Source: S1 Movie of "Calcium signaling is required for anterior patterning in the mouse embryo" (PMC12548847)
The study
The authors use mice carrying the genetically encoded calcium sensor GCaMP6f in all cells to film calcium live at successive stages from E0.5 to E5.5, and test what calcium signalling does at E5.5.

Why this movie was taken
It is the earliest stage of the series. Freshly dissected E0.5 embryos, filmed from after pronucleus formation, are untreated and in culture on a confocal microscope. Left: GCaMP6f (labelled EGFP-GCaMP6f; black-blue-magenta-red colour scale, brighter when calcium rises). Middle: grey image, labelled mem-tdTom (membrane tdTomato) but looking like transmitted light; the caption gives a CD1 cross, so the label is uncertain. Right: overlay. Short bursts (caption: every 10 s for 5 min; the frame count suggests about 30 s steps) are repeated every 20 min. The top-left clock gives seconds within a burst; the bottom-right clock gives total minutes, 0 to 780. Printed scale bar 25 µm, which seems too small for mouse embryos of this stage.

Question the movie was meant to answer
What does the calcium signal do, over seconds and over hours, in embryos at this stage?

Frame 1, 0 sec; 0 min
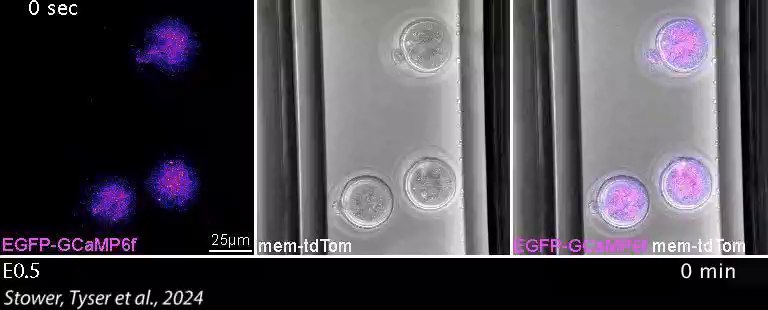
Three fertilised eggs, each still a single large cell inside its zona pellucida, are being filmed for calcium release. In mammalian eggs generally, sperm PLCζ generates IP3, which opens IP3 receptors on the endoplasmic reticulum. The resulting calcium spikes, typically minutes apart, recur for hours and drive completion of meiosis and exit from arrest. In mouse they usually fade as pronuclei form, when PLCζ is drawn into them, and can return around entry into the first mitosis. Starting after pronuclear formation, the movie therefore asks whether calcium is quiet or still pulsing: bursts can catch rises within minutes, while the 20-min repeats sample the hours toward cleavage but could miss spikes between them.

At the start, all three zygotes are rounded and uncleaved, with granular cytoplasm. Small bodies beside the upper and lower-left cells are probably polar bodies, the products of meiosis; pronuclei cannot be identified confidently. GCaMP6f gives a modest, grainy signal through each cell, and also in the upper cell's neighbouring body. So early in development, the sensor was probably loaded into the egg by the mother, though autofluorescence may contribute. The similar levels suggest resting calcium, but one time point cannot exclude a spike. The speckles are probably detector noise, not local calcium release.

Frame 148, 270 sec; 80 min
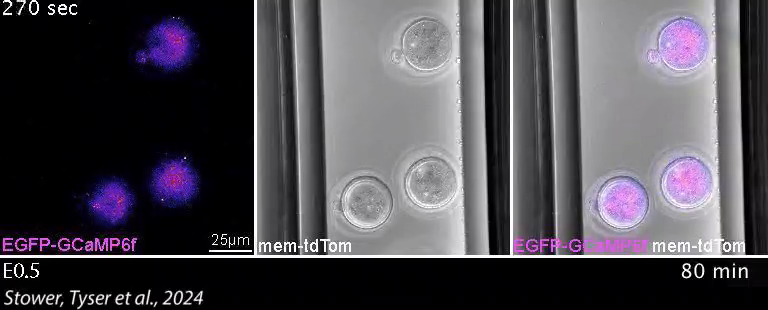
The zygotes stay at calcium rest across this interval. None shows a clear whole-cell GCaMP6f rise at the moments examined in the 0, 20, 40, 60 and 80 min bursts, and the small differences are no larger than flicker. A fertilisation-type spike would release stored calcium through the whole egg and should brighten it strongly, so this fits the quiet interphase expected once pronuclei have formed and, as known from other work, PLCζ has been sequestered in them. The movie does not show PLCζ, and brief spikes between samples remain possible.

All three cells remain round and uncleaved, with no sign of mitotic entry, and are probably in the long first interphase, replicating DNA. The upper cell's probable polar body keeps its own signal.

One correction: not all speckles are noise. A bright point at the lower-left edge of the right-hand zygote recurs at the same place for 80 min, too long for a calcium spark, so it is probably autofluorescent material on or around the egg.

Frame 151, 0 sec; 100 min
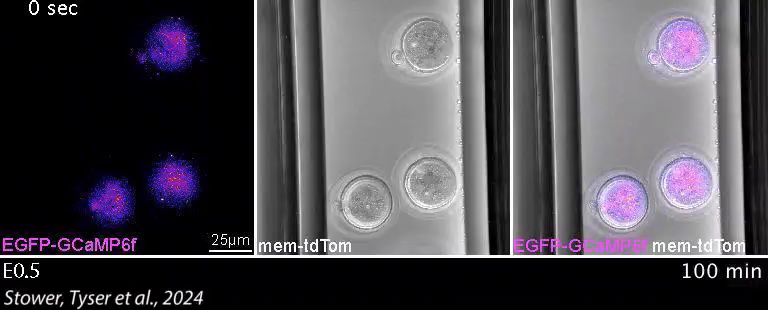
The zygotes still appear to be at calcium rest as the 100-min burst opens. None shows a whole-cell GCaMP6f rise over its 80-min level, and the slight differences in graininess are within flicker. Signal is stronger toward each cell's middle than its rim, as it was before, so this probably reflects the thickness of a round cell rather than a central calcium release.

Rest of this kind is actively maintained. In mouse eggs generally, pumps return leaked calcium to the endoplasmic reticulum or export it across the plasma membrane, so stores can remain available for later signals while the cytosol stays low. The movie does not show this pumping, and a spike in the roughly 15-min gap between bursts would have been missed.

All three cells remain round and uncleaved, with granular cytoplasm and no visible sign of mitosis, so they are probably still in the first interphase.

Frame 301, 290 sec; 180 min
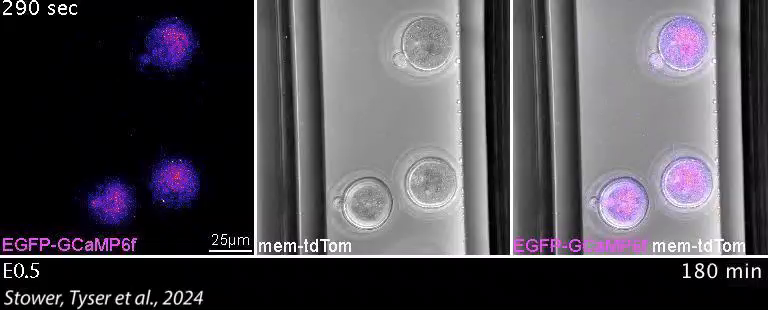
The zygotes remain at calcium rest through three hours. None shows a whole-cell GCaMP6f rise in the 100 to 180 min bursts. The longer quiet makes a regular fertilisation-type spike train less likely, though isolated spikes between samples remain possible. The resting signal has drifted down by roughly 5 to 12% in all three cells since 80 min. A slow decline shared by separate cells suits bleaching or gradual sensor loss better than falling calcium. The upper zygote's stronger signal stays off-centre, away from its polar body, so cell thickness may not be the whole explanation. Uneven sensor distribution or the focal plane could contribute, but a lasting bias is not a calcium pulse.

The upper cell's probable polar body looks fuller and smoother from about 120 min, without a clear calcium rise. It may have swollen, or simply turned or shifted in focus.

All three zygotes stay round and uncleaved, still probably in first interphase. Their continued quiet fits the absence of visible mitotic entry, but cannot show whether calcium will return then.

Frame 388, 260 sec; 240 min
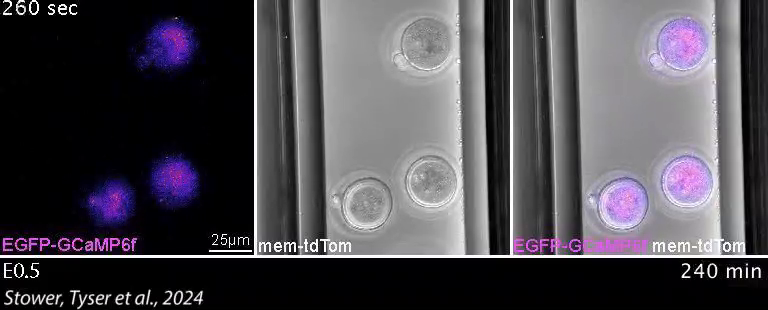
The zygotes remain at calcium rest through four hours: at the moments examined in the 200, 220 and 240 min bursts, GCaMP6f does not rise across any whole cell, and its small variations come and go like flicker. In mouse eggs generally, the fertilisation spikes have done their work once meiosis is complete and pronuclei have formed, so this quiet fits interphase. All three cells are still round and uncleaved, with no visible sign of mitotic entry.

The lower-left zygote keeps a separate patch of stronger signal at its edge, next to its probable polar body. It persists throughout the hour without spreading, so it is probably a standing difference in sensor or autofluorescence, perhaps from polar-body material overlapping the egg, rather than local calcium release. The right-hand zygote's bright edge point is much fainter by 240 min, with no change in the cell around it, which suits material shifting or leaving focus. The upper polar body shows no clear further swelling.

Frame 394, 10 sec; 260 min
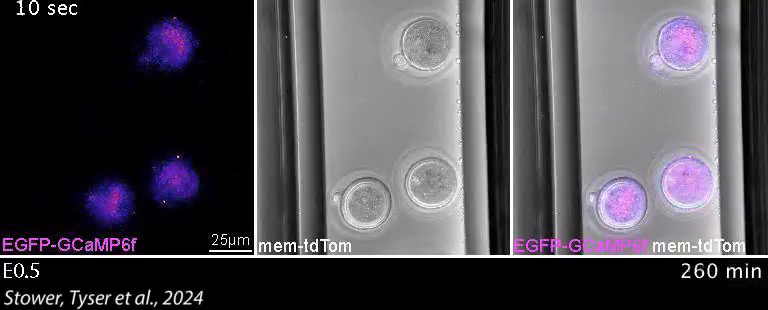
The right-hand zygote breaks the quiet with a whole-cell calcium spike. GCaMP6f is at rest at 260 sec of the 240-min burst. In the next image, still stamped 290 sec, it is about 2.4 times as strong on the display scale and raised right out to the cell rim. In the image after that, at 10 sec of the 260-min burst, it is about 12% below its old level. In the raised image, the granules of all three cells already lie as they do at 260 min, so it is really the opening of the 260-min burst. The 15-min gap therefore hides the rise, while the fall is fast, complete within about 30 sec. The other two zygotes change by only about 2%, which rules out a shared illumination change and suggests the trigger lies within this cell.

Such a global rise probably reflects regenerative release from the endoplasmic reticulum through IP3 receptors, though calcium entry could contribute; the quick fall suggests release had stopped and pumping was strong. In mouse embryos a short series of transients is known to follow nuclear envelope breakdown in the first mitosis, and is thought to come from PLCζ freed from the pronuclei (PMC11442298). This spike could be one of those, or an isolated interphase event. The cell remains round and uncleaved, which does not decide between them.

The bright edge points seen again at 260 min are small and separate, so probably surface material.

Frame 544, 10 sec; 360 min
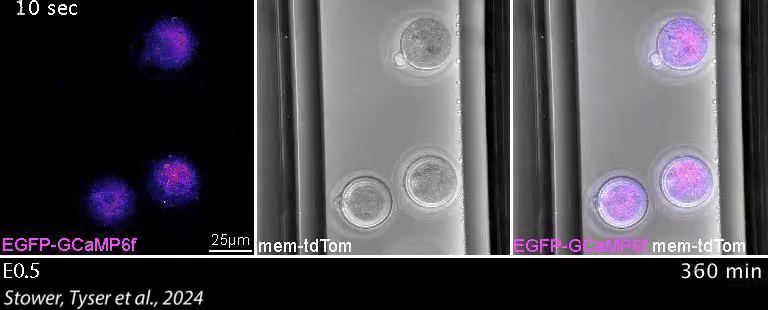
The right-hand zygote does not repeat its whole-cell spike in any burst from the rest of 260 min to the opening of 360 min. For the remainder of the 260-min burst its GCaMP6f signal lies about 12 to 20% below the pre-spike level. This may be a true undershoot as pumps clear the cytosol, though image compression after so bright an image could contribute. By 280 min it is back at the pre-spike level, and it then stays at most about 8% above it, so resting calcium is not clearly raised. What does change is its pattern: the smooth, centre-weighted signal becomes clumped and remains so. A lasting regrouping of organelles and cytoplasm at mitotic entry would do this, and would place the spike near nuclear envelope breakdown, but a shift in focus could look similar. The other two zygotes do not change in this way at the same time.

The lower-left zygote loses its off-centre streak and the patch near its polar body by 340 min, probably because the cell turned, which supports a standing difference rather than calcium release. By 360 min a round zone at its centre is dimmer than the cytoplasm around it, perhaps a pronucleus excluding the sensor.

All three cells remain uncleaved, so the spike was not followed by cleavage within 100 min.

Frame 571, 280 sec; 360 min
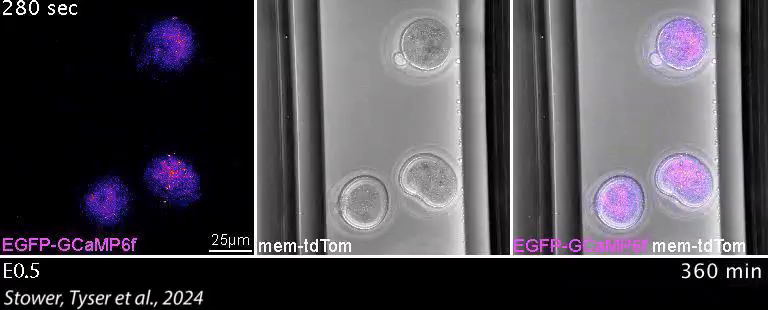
The right-hand zygote begins its first cleavage. It is still round at 250 sec, but by 280 sec its surface is drawn in on one side, fitting an early, asymmetric furrow. The lower-left zygote has become oval, through early elongation, turning or passing deformation, while the upper one stays round. In animal cells generally, the anaphase spindle activates RhoA at the cortex, and an actomyosin ring pulls the membrane inward.

The granules shift in all three cells at this same moment, as at the end of every burst so far, so this image is really the opening of the 380-min burst. The furrow therefore began unseen, somewhere in the 15-min gap before it.

No whole-cell GCaMP6f spike accompanies furrowing in these images; the right-hand cell only keeps its clumped signal, at much the same strength as over the past hour. First mitosis in mouse lasts about 90 to 120 min (PMC5575289), and the spike came about 120 min before this furrow. It may therefore have fallen near mitotic entry, and this cell has probably spent much of the time since in mitosis.

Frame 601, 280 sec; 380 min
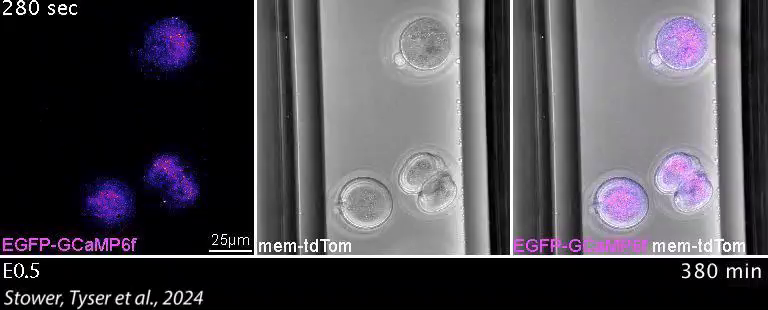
The right-hand zygote completes its visible first cleavage into two blastomeres. The furrow deepens slowly from one side between 40 and 220 sec, then by 280 sec a boundary separates two rounded cells. One-sided ingression probably reflects an actomyosin band constricting more strongly, or starting earlier, on that side. A midbody may still join the daughters, but this view cannot show it.

That last jump again suggests the end-of-burst image was taken after the gap: the 360-min one closely matches the opening of the 380-min burst.

No whole-cell GCaMP6f spike accompanies ingression at these moments. Stronger signal persists between the furrow tip and the opposite cortex, then weakens once the daughters form. Local calcium is possible, but thicker cytoplasm or uneven sensor would look similar.

The lower-left zygote is round again and undivided, so my suggestion of anaphase elongation was probably wrong; it more likely turned or deformed temporarily. The upper zygote remains uncleaved, showing these embryos are not synchronous.

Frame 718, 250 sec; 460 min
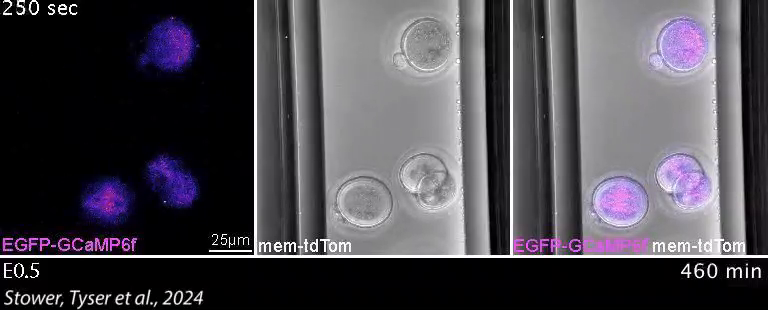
The lower-left zygote's GCaMP6f signal climbs slowly while the right-hand embryo's falls after cleavage, so cells at different cycle stages change in opposite directions. From 380 to 460 min the lower-left cell's total signal rises about 17% without a spike, and its dim centre fills in until it is the strongest part. The upper zygote does not brighten over the first 60 min of this, so the cause lies in the cell. Nuclear envelope breakdown, mixing sensor into a former pronucleus, could fill the centre; slightly raised calcium in mitosis, rounding or a focus shift could add to it. The cell is slightly oval by the end. This might be anaphase elongation, but it was briefly oval about 80 min earlier without dividing, and no furrow shows.

The right-hand embryo settles into its two-cell state, and its signal falls by about a third from its level at furrowing. Its blastomeres become smoother and overlap more in this view, probably as cortical tension relaxes and the pair presses together or turns. One daughter's brighter patch toward the shared boundary fades by 460 min. Calcium may be returning to a lower level after mitosis, but turning and sensor redistribution or degradation could do the same. A bright point near the boundary is too small to call a calcium event.

The upper zygote stays round and uncleaved; its signal has stepped up by about 8% since 440 min, too recently to interpret.

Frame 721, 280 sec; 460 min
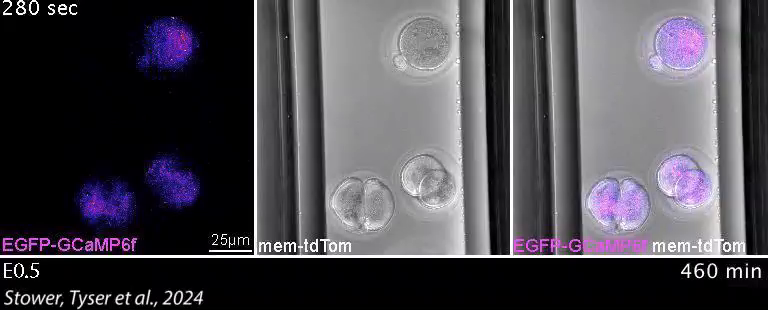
The lower-left zygote undergoes its first cleavage, roughly 100 min after the right-hand one. The oval cell of 250 sec now has indentations on both sides and a boundary running between two similar-sized halves, so its elongation at 460 min was probably anaphase, as I had tentatively suggested. Its furrow looks more two-sided than the right-hand embryo's. As before, this end-of-burst image follows the 15-min gap, which hides most of the ingression.

GCaMP6f shows no whole-cell spike here; instead the signal that had built up over the previous 80 min drops by about 8%. The central concentration splits with the cytoplasm: one daughter keeps a stronger patch, and signal still spans the boundary on one side, through incomplete separation or overlap in depth. Uneven sensor or thickness could explain this as well as calcium.

No spike was seen in this cell beforehand either, so a spike like the right-hand zygote's either escaped sampling or is not needed for cleavage. The slow build-up came at the right time to be mitotic, but cannot be assigned to calcium. The upper zygote remains uncleaved, with its signal now clearly higher than at 440 min.

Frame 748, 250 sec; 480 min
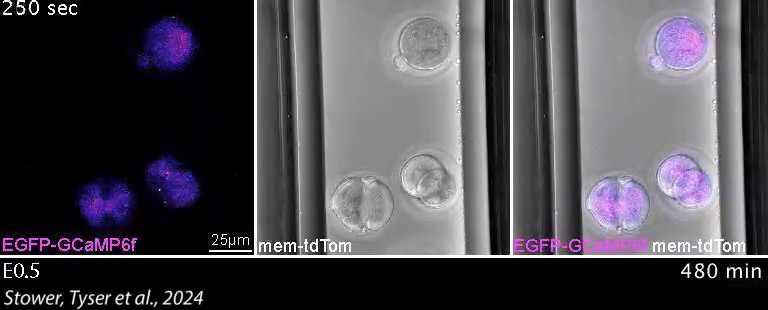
The lower-left embryo holds its new two-cell form without a calcium spike. Its GCaMP6f signal stays low across both blastomeres, still somewhat stronger in one daughter and continuous across part of the boundary. That pattern lasts the whole burst, so it fits thicker or overlapping cytoplasm, or uneven sensor, better than a brief calcium release. The boundary persists while the pair keeps a compact, nearly round outline within the zona; the daughters are probably relaxing and pressing together after cytokinesis, though this is barely resolved over four minutes.

The earlier-cleaved right-hand embryo also stays at rest. A bright point near its blastomere boundary persists from at least 130 to 250 sec without spreading, so it is probably a fixed deposit rather than a calcium spark.

The upper zygote remains round and uncleaved, but its whole-cell signal is now about 14% above its 440-min level and stays there through the burst. This is no spike. It resembles the slow build-up in the lower-left cell before that cell cleaved, so it may mark mitotic entry, through modestly higher calcium, cytoplasm mixing as the pronuclei break down, or rounding of the cell.

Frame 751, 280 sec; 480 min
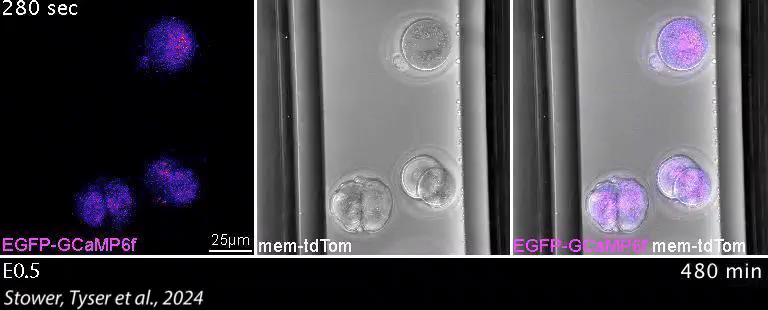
The lower-left embryo separates its two blastomeres more fully, with no calcium spike. The GCaMP6f signal that spanned part of their boundary is now split by a dark gap along it, and the grey image shows a continuous dividing line between two flattened faces. This supports the earlier bridge being incompletely separated or overlapping cytoplasm rather than calcium release, though a small turn could also open the gap. Each daughter now has a similar, modest signal, so the earlier imbalance was not lasting. This end-of-burst image again follows the 15-min gap, so the separation was gradual. Sealing of the membranes by abscission cannot be seen.

The right-hand embryo stays at calcium rest. Its daughters remain pressed together and overlapping, and the bright spot near their boundary persists without spreading.

The upper zygote is still round and uncleaved, and its signal stays at the raised level reached by 480 min, without a spike. Its centre looks smoother than the granular cytoplasm around it, perhaps a pronuclear or spindle region that excludes organelles. Together with the raised signal this makes mitosis likely, but does not establish it.

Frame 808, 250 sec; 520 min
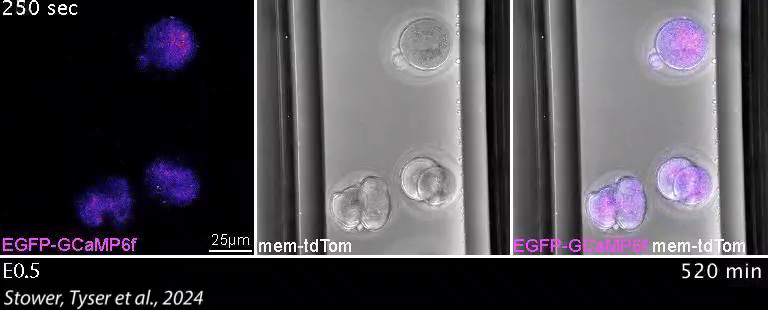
The lower-left embryo's two blastomeres shift against each other after cleavage, without a calcium spike. During the 500-min burst the gap between them is bridged again by GCaMP6f signal, and by 520 min one daughter stands taller and offset from its sister, with a deeper notch between them. Most of this shift falls between bursts, so it is slow, and probably reflects the cortices relaxing and the pair turning within the zona. The returning bridge fits overlapping cytoplasm, so my last note's "separates more fully" was probably partly a change of view. One daughter's slightly stronger patch lasts the 520-min burst and looks like thickness or sensor distribution.

The right-hand embryo stays at rest, and its bright points keep to the edge without spreading, as surface deposits would.

The upper zygote is still round and uncleaved, and its signal holds at the raised level it reached by 480 min, with no spike. Its smooth centre is harder to see by 520 min, which could mean pronuclear breakdown or a spindle forming, but equally a focus change. Its sisters' divisions show that its delay is not a failure of the whole culture.

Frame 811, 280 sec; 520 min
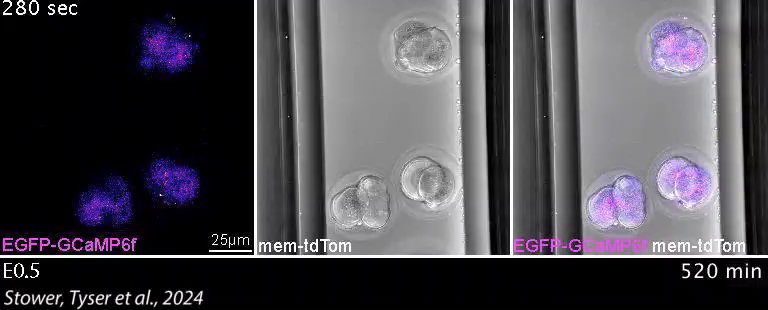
The upper zygote, the last of the three, now enters its first cleavage, about 60 min after the lower-left one and 160 min after the right-hand one. It was round at 250 sec, but its outline is now lumpy, with a notch in one side and a boundary starting to cross the cytoplasm. The uneven surface probably reflects cortical contraction and bulging during cytokinesis; fragmentation is less likely but needs later frames to exclude. The fading of its smooth centre by 520 min now fits pronuclear breakdown or mitosis better than a focus change. As before, this end-of-burst image follows the 15-min gap, hiding the furrow's onset.

GCaMP6f shows no whole-cell spike here. The signal, raised since about 460 min, is instead about 9% lower, as it was when the lower-left zygote cleaved. The former off-centre concentration is now two patches, one in each forming half, as expected if cytoplasm and sensor are being partitioned. New bright points at the edge are too small to call calcium release.

The two already cleaved embryos stay near rest, with only grainier signal.

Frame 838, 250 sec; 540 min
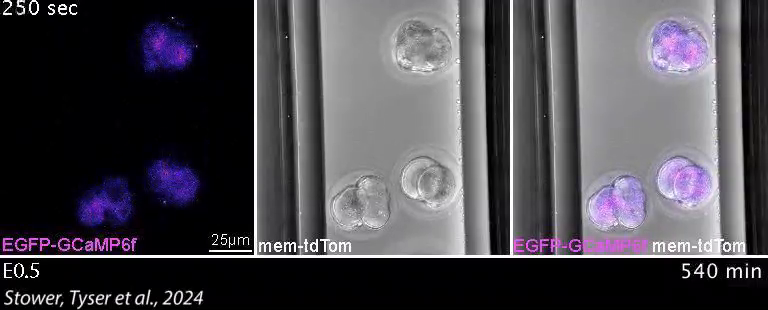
The upper embryo carries its first cleavage further, without a calcium spike. Over the four minutes some surface bulges round off while the notch between two broad lobes persists. This is what a contracting actomyosin ring would do as parts of the cortex relax, but the outline is still uneven and the boundary is not clear all the way across, so an orderly division is not assured.

GCaMP6f stays concentrated in two patches, one per forming daughter, while the embryo's total signal slides down by about 10% during the burst. Lasting patches suit cytoplasm and sensor gathered around each new nucleus, or simply thicker cell centres, better than calcium release. The overall fall could be calcium declining as mitosis ends, or cytoplasm moving out of the focal plane. The separate weaker signal at its edge is probably still the polar body.

The two older embryos remain at rest. In the lower-left pair, the taller daughter's signal is dimmer in its middle, perhaps a re-formed nucleus excluding the sensor. The graininess I noted at 520 min vanishes in all three embryos at once, so it was image noise, not calcium activity.

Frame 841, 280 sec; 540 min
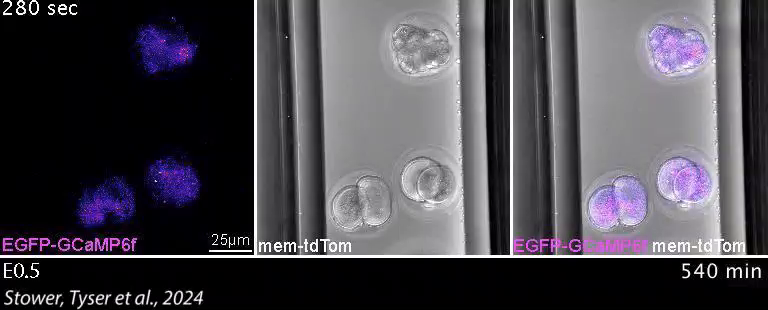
The upper embryo's first cleavage becomes irregular instead of resolving cleanly. At 250 sec it had two broad lobes, but now its outline is angular, with several bulges and creases and no single boundary between two daughters. Its cortex is probably contracting unevenly, pushing out blebs where the membrane is weakly held. This could be a transient, disordered cytokinesis, a failing furrow or the start of fragmentation.

One of its two GCaMP6f patches largely fades, while the other persists in the lobe on the opposite side. That lobe may have higher calcium, but the reshaping could equally have gathered or thickened its cytoplasm. No whole-cell spike appears.

The lower-left embryo's daughters now lie more evenly side by side with a flatter contact, probably through adhesion or turning. The right-hand pair stays at rest. Graininess returns in all three embryos, again as image noise. This last image follows the 15-min gap, so these shape changes need not be fast.

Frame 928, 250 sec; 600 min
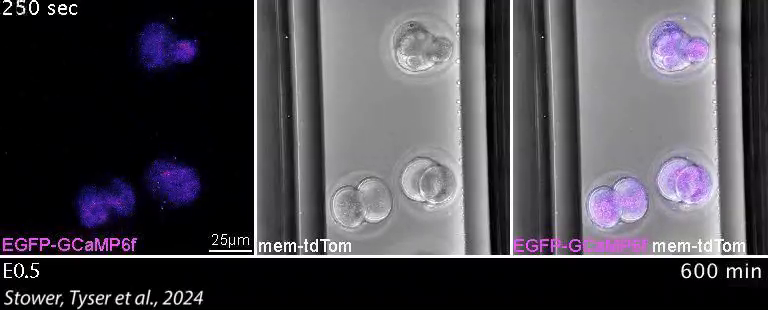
The upper embryo is breaking up into unequal pieces rather than dividing into two matching blastomeres. From 560 to 600 min, one lobe pinches into a small rounded body, and smaller round pieces become distinct within the larger remainder, so fragmentation or a badly unequal cleavage now fits better than a transiently disordered one. Probably its actomyosin cortex is contracting in the wrong places, as in embryos whose spindle or chromosomes fail to direct a single furrow; light or culture stress could contribute. Whether the pieces are sealed off, or which contain nuclei, cannot be seen.

The small lobe keeps a stronger GCaMP6f signal in every burst for the hour. That is not a spike: it could be sustained high calcium, perhaps in a stressed fragment, or sensor-rich cytoplasm trapped there.

Both two-cell embryos remain intact and near calcium rest. The lower-left pair's blastomeres look rounder with a deeper notch by 600 min, probably a small turn or loosened contact.

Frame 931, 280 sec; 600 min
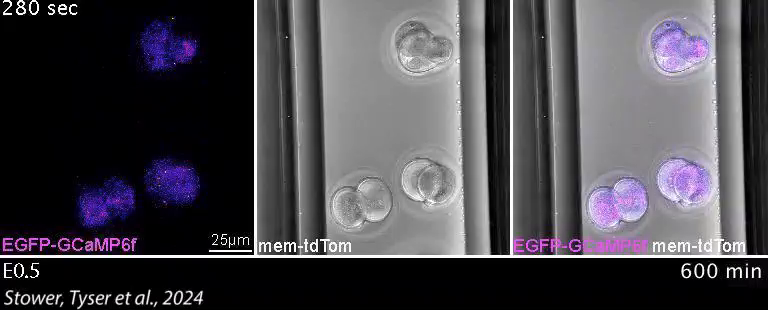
The upper embryo keeps changing shape without settling into two blastomeres. The small lobe now looks broader and sits closer against the remainder, and the rounded pieces inside have rearranged, though one small piece is still distinct. Its cortex is probably still contracting unevenly, or the pieces are rolling over one another within the zona. The lobe's earlier pinching may therefore have been partly a matter of view, and whether it is a sealed fragment stays open. If this end-of-burst image again follows the gap, the change took minutes rather than 30 sec.

Stronger GCaMP6f signal remains in that lobe but is now concentrated toward its outer side. This is no new spike: sensor-rich cytoplasm shifting with the lobe would explain it, as would sustained local calcium.

The right-hand pair's daughters overlap slightly differently, with signal strongest where they overlap, as doubled thickness would give. Neither two-cell embryo shows a calcium rise, and the returning graininess is detection noise.

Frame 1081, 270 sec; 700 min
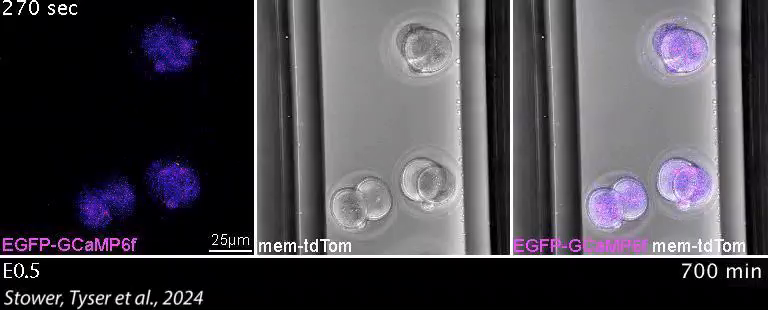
The upper embryo draws itself into a compact, nearly round mass. Its projecting lobe stays distinct through about 640 min, then flattens or merges into the outline, leaving by 700 min one large rounded body with a darker crescent beside it. A relaxing cortex, a regressing furrow, or pieces rolling over one another could do this. My earlier preference for fragmentation is therefore weakened: this could be a failed division or an overlapping unequal pair, and nuclei cannot be seen to decide.

The lobe's stronger GCaMP6f signal fades with its shape, over tens of minutes, fitting redistributed cytoplasm better than a spike, though a slow calcium decline remains possible.

At the right-hand pair's cleft, a small granular body that has lain there since before this interval carries its own signal from about 660 min. It is probably a polar body coming into view, since the second often lies near the cleavage plane, although a bleb is possible. Both two-cell embryos otherwise stay intact, with no whole-cell calcium spike, as expected of quiet interphase.

